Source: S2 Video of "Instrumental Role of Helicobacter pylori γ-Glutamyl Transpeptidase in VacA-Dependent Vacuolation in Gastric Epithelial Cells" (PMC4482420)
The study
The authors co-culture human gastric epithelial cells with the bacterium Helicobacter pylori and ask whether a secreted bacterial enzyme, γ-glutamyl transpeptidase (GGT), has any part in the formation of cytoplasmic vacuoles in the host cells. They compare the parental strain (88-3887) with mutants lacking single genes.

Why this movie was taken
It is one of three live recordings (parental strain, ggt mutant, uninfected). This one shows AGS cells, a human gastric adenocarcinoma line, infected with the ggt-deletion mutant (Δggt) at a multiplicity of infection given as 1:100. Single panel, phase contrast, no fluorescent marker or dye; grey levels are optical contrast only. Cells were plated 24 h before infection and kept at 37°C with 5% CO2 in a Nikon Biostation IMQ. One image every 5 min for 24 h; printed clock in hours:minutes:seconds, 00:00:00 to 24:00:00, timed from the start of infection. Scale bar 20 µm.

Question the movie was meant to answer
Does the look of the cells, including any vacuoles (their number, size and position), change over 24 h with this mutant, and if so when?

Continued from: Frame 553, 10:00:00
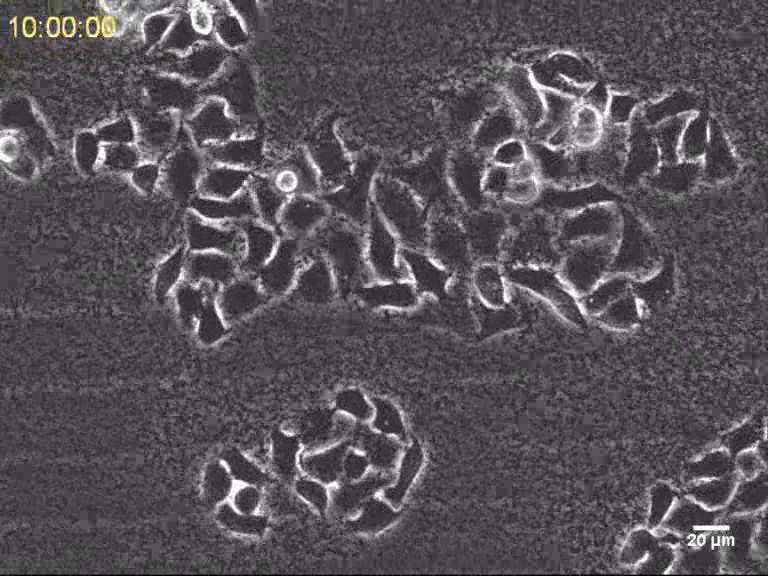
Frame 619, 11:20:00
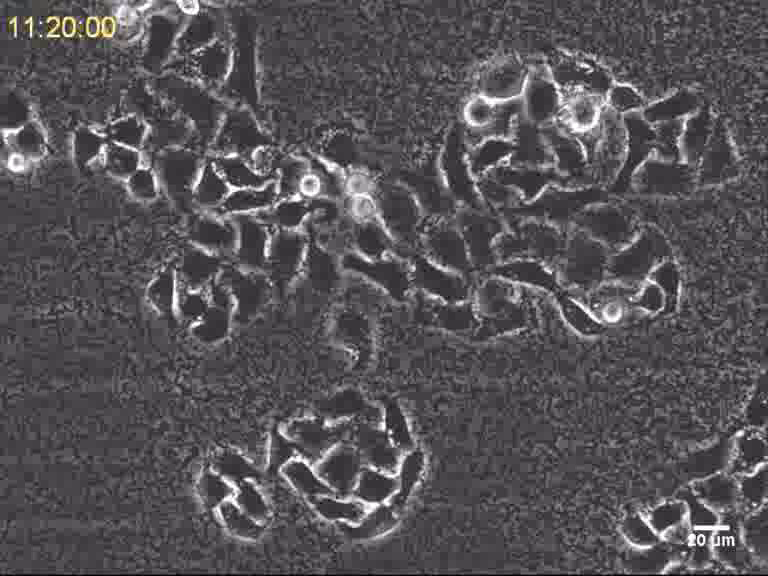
The AGS cells have begun to gather fine bright vesicles by 11:20, the first change here that looks like vacuolation without GGT. In a cell where the left and main islands meet, a row of beads about 1 µm across has lined one side of the dark, probably nuclear, centre since 11:05. In an upper left cell, granules beside the nucleus at 10:40 have sharpened into discrete beads. Late endosomes collect near the nucleus, so VacA-driven swelling would fit, but lipid droplets or lysosomes would look alike, and most cells show nothing yet.

Division continues. At the main island's lower right corner, a cell rounded by 10:15, was a pair by 10:25 and now has one sphere left beside newly flattened cells, probably including its sister. Near the islands' junction, another cell rounded by 10:55 and was two-lobed by 11:05, as expected for cytokinesis.

The dark discs beside the long-lived paired spheres became angular, spread cells by 10:40. They were therefore not vacuoles, and my dying-cell reading now looks wrong. The lower island's central disc likewise widened into a polygonal cell.

A cell has crawled from the lower border into the open gap, probably by lamellipodial protrusion with weakened neighbour contacts. H. pylori CagA can promote scattering in AGS cells in other work [PMC8777890], but one cell is weak evidence here.

The upper-right rounded cell has stayed up for three hours without dividing, so mitotic delay or poor attachment is likelier than normal mitosis.

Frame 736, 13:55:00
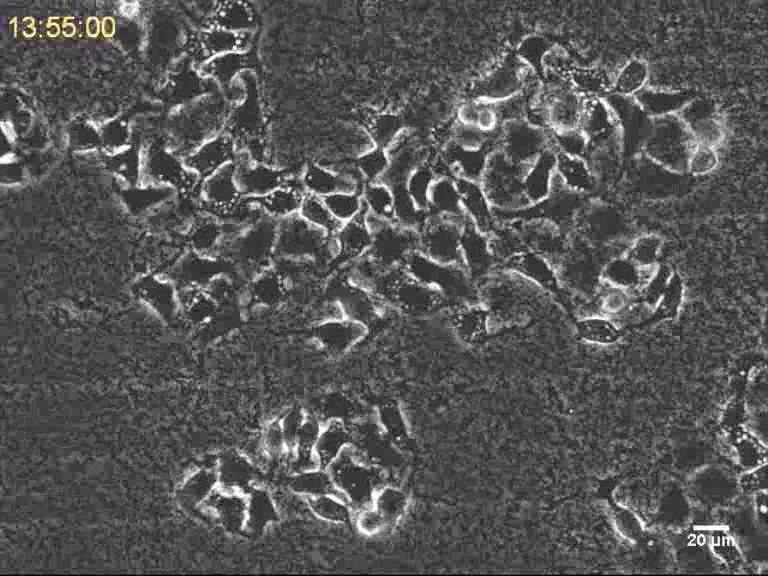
The AGS cells are filling with small vesicles, as the change first seen in single cells spreads to several islands. Clusters of discrete bright inclusions, about 1-2 µm across, stood out on the main island's upper edge from about 11:40 and kept enlarging in the upper left cells; by 13:55 they are present across several islands. Many lie around a dark, probably nuclear, centre. VacA-driven swelling of late endosomes fed by urease-derived ammonia would fit, and the speckle of bacteria over open substrate has roughly doubled since 8:00, which would raise toxin and ammonia. Lipid droplets or stress-related lysosomes look similar, however, and only the uninfected movie can exclude ageing of the culture. The response is uneven: lower-island cells hold few.

Division continues. A sphere near the islands' junction at 12:10 was a pair by 12:20 and had largely flattened by 13:00, as cells there packed together, and a lower-island cell also divided by about 12:00. Re-spreading is less reliable: the rounded cell on the upper edge became a pair by 11:40, yet both members are still round more than two hours later. The cell that crawled into the gap had rejoined the border by 11:45, weakening scattering, and the upper-right rounded cell is losing refractility without evident division.

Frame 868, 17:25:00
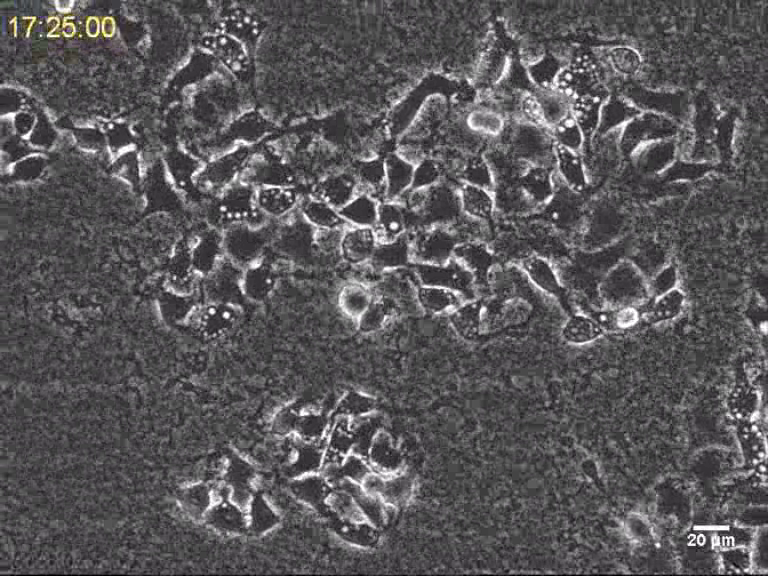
The vesicles in the AGS cells are swelling as well as spreading to more cells, which strengthens the case for vacuolation without GGT. Fine inclusions between the left and main islands became a discrete row along one cell's edge by 16:10. On the upper right edge and in the upper left cells, clusters now hold spheres of about 2-5 µm. Osmotic water entry into late endosomes, perhaps with vesicle fusion, would fit, and urease could supply the ammonia. Lipid droplets can also enlarge, so identity and cause remain unproven. Many neighbours hold few, and the lower island only scattered ones, so susceptibility or toxin uptake probably varies.

Division seems to continue: in the lower island a rounded cell was a pair by 15:00 and had flattened by 16:10. Another cell on the main island's lower border has newly rounded. Cells beside the upper gap have stretched into long shapes, possibly a CagA-like response or simply migration.

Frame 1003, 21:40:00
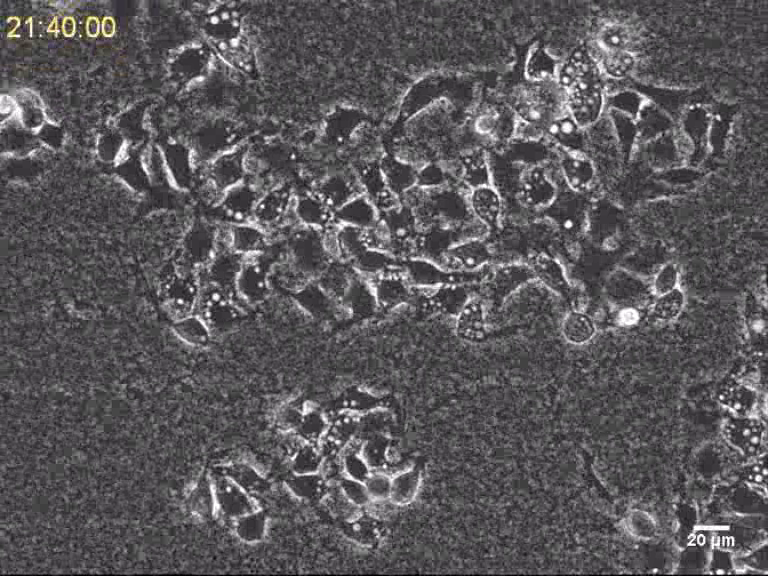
The AGS cells are recruiting more neighbours into the vesicle-bearing state, while already loaded cells fill further. In the packed cell on the main island's upper right edge, the chain of beads has become a crowded set of larger spheres filling an oval body. Along the lower border, vesicle rows and clusters are clear by 20:55-21:40, and more lower-island cells hold some. In the lower-left cell, the two largest spheres changed little, from about 3.7 to 4 µm, but the fine beads around its dark, probably nuclear, centre swelled by 19:00 into a ring of at least half a dozen distinct spheres. Small vesicles therefore grow faster than large ones here, as continued endosomal swelling or fusion could produce. Lipid droplets remain possible.

Division still completes: the lower-border sphere stayed round until 17:45, was a pair at 17:50 and had flattened cells in its place by 18:45. I find no later clear cleavage. Some rounded cells never recover. The upper-edge pair from 11:40 has not visibly re-spread, and the sphere left at the lower right corner after a division at 10:25 has become compact and intensely refractile, probably dying. The vesicle-filled cell beside it rounded between about 19:10 and 20:10 and has stayed round, suggesting weakened adhesion. The stretched cell by the upper gap shortened by 19:25, weakening my CagA-like reading.

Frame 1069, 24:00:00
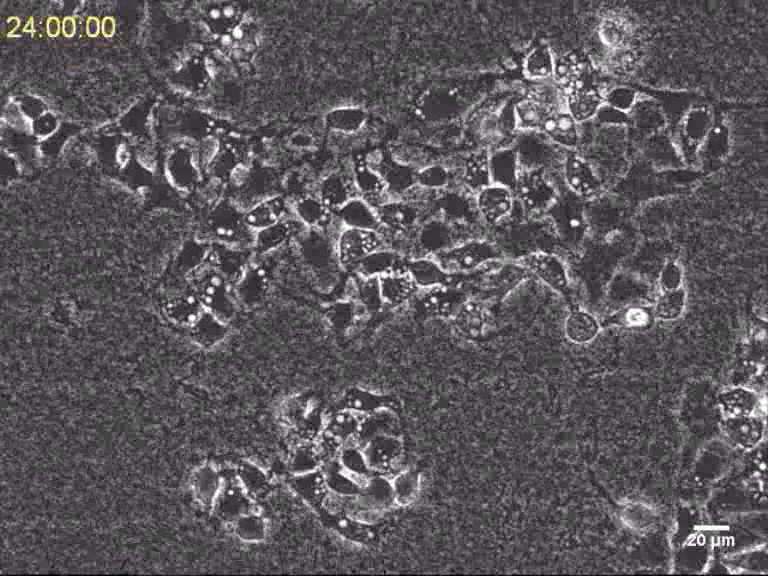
The AGS cells end the 24 h with vesicles retained and redistributed rather than cleared, and a few more cells join the loaded state. In the main island's centre, a small group of spheres became a distinct cluster within one sharply outlined cell by 22:55 and persists. The large upper-edge cell beside the gap flattened by about 22:55, and small vesicles now ring its dark, probably nuclear, centre, as late endosomes gathered there would. In the lower-left cell, large spheres have shifted into a chain and the largest reached about 4.7 µm by 23:00, from about 4 µm at 21:40, so swelling or fusion is slow but has not stopped.

Loaded cells also remodel: the packed upper-right oval became angular, and the lower-border one lost its sharp rim and flattened, so vesicle load does not fix shape or prevent spreading. The lower-right rounded cell never re-spread. No division is clear here, but a brief one could be missed.

If these are vacuoles, GGT is not essential for them. In the companion recordings, uninfected cells show no such clusters at 24 h, which argues against simple culture ageing, whereas most parental-infected cells are packed with spheres. The milder picture here would fit a contribution from GGT, but one recording of each cannot establish it, and lipid droplets are not excluded.

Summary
AGS cells infected with Δggt H. pylori went on growing and remodelling for hours before they filled with vesicles. From 0:00 to about 10:00 they rounded, cleaved and re-spread, often within an hour or so, probably through mitotic cortical tension followed by renewed adhesion; one early doublet took about three hours. The left and main islands joined into one sheet. Many other cells rounded and flattened without dividing, so rounding alone did not mean mitosis. Meanwhile the bacteria probably multiplied: fine dark specks over open substrate rose from about 2% of its area at 3:00 to 17% at 12:00 and 24% near the end, and stayed absent in the uninfected recording.

Isolated inclusions appeared in one cell by about 7:55. Rows and clusters beside the nucleus became clear in single cells at 11:05-11:40 and in several islands by 13:55. Vesicles reached about 2-5 µm by 17:25, more cells held them by 21:40, and they persisted to 24:00. Most loaded cells stayed attached.

In other work, VacA makes anion channels in late endosomes, which trap ammonia and swell osmotically [PMC10821523]. A mutant that keeps VacA and urease could still drive this, which fits the sequence, but the movie shows neither the molecules nor the vesicles' identity.

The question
Yes, the cells' appearance changes. At 0:00, 2:20 and 5:15 they show no clear vacuoles, and at 10:00 only a few inclusions in isolated cells. Clusters become clear in the first cells shortly after 11:00, spread across islands by 13:55, then enlarge and involve more cells. By 24:00 many cells, though not all, carry bright spheres of about 1-5 µm, often around a dark, probably nuclear, centre or along one edge.

The movie answers clearly that vesicles appear and roughly when, but only partly whether they are vacuoles. The companion recordings help. Uninfected cells stay free of such clusters to 24:00, so culture ageing alone is unlikely. Parental-infected cells show clusters from about 12:00 to 14:00, and by 23:30 most are packed with spheres. Onset is thus similar with the mutant but the final load is lighter, as expected if GGT contributes without being essential. With one recording per condition and unmatched bacterial load, this is suggestive only. Lipid droplets and stress-related lysosomes remain possible, and small early vesicles may have been missed.

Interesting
1. Neighbouring cells differ strongly in vesicle load, and some stay nearly empty at 24:00, whereas most parental-infected cells are full by then. Toxin uptake, bacterial contact or cell-cycle stage could set susceptibility, with limited ammonia leaving only the most sensitive cells loaded. The unevenness is certain; its cause is a guess. Labelled VacA, a cell-cycle reporter and neutral red or LAMP1 staining, read cell by cell, with and without added ammonium chloride, would test this.

2. Vesicle growth is size-dependent rather than finished. In the lower-left cell the largest sphere stayed near 4 µm from about 18:20 to 21:40 and reached about 4.7 µm by 23:00, while the fine beads around it became a ring of distinct spheres by 19:00. Osmotic balance or limited membrane supply could slow large vesicles, and fusion could then enlarge them stepwise. Confidence is moderate, because this is one cell and single vesicles were not tracked. Endosome-labelled tracking of fusion, with a lipid dye to exclude droplets, would test it.

3. Division fades late. The last clear cleavage is at 17:50, whereas uninfected cells, though denser, still form fresh pairs near 23:45, so crowding alone is unlikely to explain it. A pair formed at 11:40 had not visibly re-spread by 21:40, and the sphere left from a division at 10:25 became compact and refractile, so re-adhesion or survival after mitosis may also fail. Infection, nutrient use by bacteria or vesicle load could be responsible. Confidence is moderate, because there is one recording of each and cleavage is hard to see late. A histone reporter could count mitoses against vesicle load in infected and uninfected cultures at matched density.

